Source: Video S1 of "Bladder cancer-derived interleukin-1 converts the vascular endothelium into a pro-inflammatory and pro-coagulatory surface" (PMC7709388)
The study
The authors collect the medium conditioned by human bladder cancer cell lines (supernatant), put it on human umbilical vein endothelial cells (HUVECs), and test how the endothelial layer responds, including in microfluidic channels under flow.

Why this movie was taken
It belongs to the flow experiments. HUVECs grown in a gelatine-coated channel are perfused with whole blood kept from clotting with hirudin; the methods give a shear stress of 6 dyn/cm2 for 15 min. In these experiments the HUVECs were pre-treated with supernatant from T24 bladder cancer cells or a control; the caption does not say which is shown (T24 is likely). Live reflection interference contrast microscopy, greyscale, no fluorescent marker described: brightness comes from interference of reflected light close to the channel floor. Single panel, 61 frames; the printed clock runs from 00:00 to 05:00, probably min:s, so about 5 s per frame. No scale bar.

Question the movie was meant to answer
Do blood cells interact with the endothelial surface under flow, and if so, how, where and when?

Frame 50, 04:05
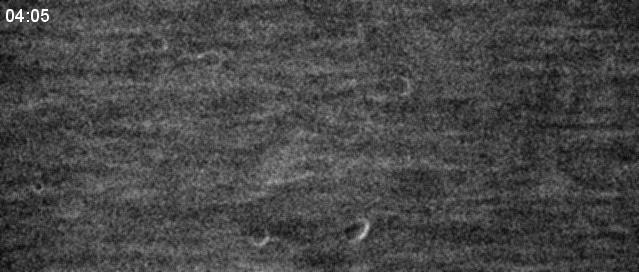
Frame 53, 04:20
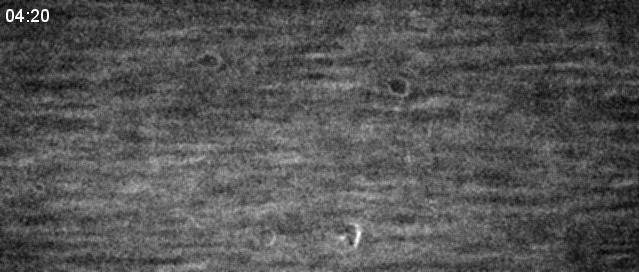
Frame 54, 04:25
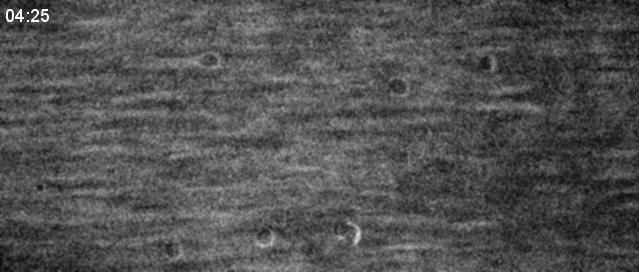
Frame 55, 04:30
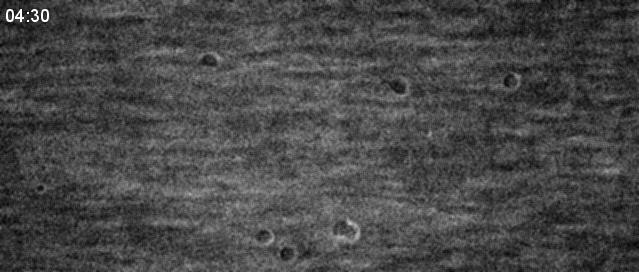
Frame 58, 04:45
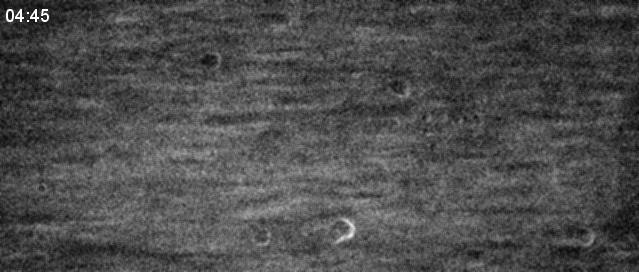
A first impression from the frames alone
A newly captured cell moves against flow within seconds of appearing. Seen: nothing is recognisable at this cell's later site at 04:00. At 04:05 a bright crescent-rimmed cell is there, and by 04:15-04:20 it already lies slightly upstream. It continues in small steps to 05:00, in total about four-fifths of its length to one full length. The nearer lower-lane cell and the two older held cells do not share this shift. Known: leukocytes can crawl upstream on ICAM-bearing endothelium, usually after a phase of arrest and polarisation. Inference: here that phase would be very short, so the cell may have arrived already polarised or pre-activated. If it is leukocyte-sized, the speed is in the range of known intravascular crawling. An earlier arrival masked by the stream is possible.

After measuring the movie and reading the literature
One new-caught blood cell promptly creeps upstream
One of the four cells seen sticking to the vessel-lining layer out of flowing blood crept steadily against the flow from the first seconds after it appeared, a behaviour already known for white blood cells.

What cannot be tested comes first: nothing here identifies the cell, shows which adhesion molecules it uses, or links its behaviour to the tumour supernatant, because there is no label, blocking or control movie. What can be tested is the movement, and that is real in one of four held cells.

White cells leave blood by being caught, rolling, stopping and then crawling to an exit. Here whole blood runs over endothelium treated with T24 supernatant (legend), and rollers fix the flow as left to right. At the site of the large lower cell nothing resembling it is detected in frames 1-49; it is found in all 12 frames from 04:05. Pasted copies are recovered at full contrast and in 83% of frames at half contrast, but in only 48% at about a third, so a faint earlier phase remains possible. The cell then moves 18.8 px upstream in 55 s, at -1.72 px per frame [-1.89, -1.57], against 0.32 px of noise. Trailing edge, rim and centre move together, and the course is linear, without the slowing expected of passive relaxation. Small surface shifts, if real, run the other way along the flow, though they may account for part of its sideways movement.

The other three cells limit the claim. The smaller neighbour slides forward for 15 s and then retreats upstream for 40 s, contrary to the first report. The upper right cell backs by only 2 px in its first 30 s, and about 7 px more by frame 15 in poorly resolved frames. The upper left cell moves downstream. Comparing ages after arrival, prompt sustained upstream movement is the exception in this field.

The likeliest reading is a leukocyte crawling upstream. That it arrived polarised or pre-activated is unsupported and unnecessary. Masking, emergence from below, or movement of the layer beneath are less likely but not all excluded.

The paper uses the video only as an example of recruitment; its flow figure and Fig. S2 hold endpoints and platelet data, not tracks. The behaviour is established: T cells caught from flow on activated HUVECs first crawl upstream, choosing direction within 30 s, and on ICAM-1 may start before they look polarised; half of crawling neutrophils go against flow. What is left is a single finer-timed example in a new setting. A test needs 1 s sampling, CD3/CD14/CD66b labels, untreated endothelium, and LFA-1 and ICAM-2 blockade.

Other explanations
Probabilities are judgements and overlap.
(1) Earlier arrival, masked: for, a copy at 35% contrast is missed half the time; against, never detected in 49 frames and 83-100% detectable at half to full contrast. About 10%.
(2) Stage drift: for, small surface shifts; against, these are downstream in x and the older cells move 0.00-0.03 px/frame. About 1%.
(3) Rim tilt on a fixed footprint: for, the rim swings around the cell; against, the trailing edge and dark centre also move about 20 px. About 3%.
(4) Passive relaxation or spreading after capture: for, the smaller cell's advance then retreat; against, the large cell's course is linear without slowing. About 5% for the large cell; open for the smaller.
(5) Upstream retraction of the endothelial cell below: for, both lower-lane cells move upstream after frame 53; against, the patch between them matches +1.7 and +5.1 px downstream, though the second value has correlation 0.70 and is contaminated. About 5%.
(6) Cell emerging from beneath the endothelium: not testable in unlabelled RICM. About 5%.

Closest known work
Nearest, opened in passages: PMC6527389. Human CD4+ T cells caught from flow on TNF-activated HUVECs first crawl upstream, choose direction within 30 s of arrest, and on ICAM-1 start before obvious polarity. Same: capture from flow, HUVECs, early upstream movement. Differs: purified T cells, TNF, 100 s-1, images every 30 s.
PMC10503216, opened in passages: 50% of neutrophils with a distinct crawling phase (at least 20 um) go against flow, needing ICAM-2; 5 s imaging, 0.8 dyn/cm2, isolated neutrophils on BOECs.
PMC10651737, review, opened in passages: upstream migration is pervasive among leukocytes via LFA-1/ICAM-1; none shown for monocytes on endothelium.
PMC13741953, abstract only: KG-1a upstream migration.
Left as new: only the setting (whole blood, T24 supernatant, 6 dyn/cm2) and a 5 s time step, in one cell. One search on tumour-conditioned endothelium gave no match.

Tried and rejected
Rim thresholding was too noisy for the dim cells; replaced by template tracking with a pasted stationary control. A roller template over whole frames gave mostly stream texture; a blob filter recovered one roller sequence. A frame-wide search for the cell before arrival cannot separate cells from texture (0.59-0.76); frame 49 has a ring near x 230, y 237 that could be either lower-lane cell arriving. Arrival tracks of the two older cells are weak: scores for frames 18-22 (left) and much of 13-29 (right) are at or below the null level, 0.70-0.73, and some frames lock onto other objects, e.g. a passing cell in frame 5. Rejected: that the nearer cell does not shift, and my draft hint that new arrivals as a class move upstream.

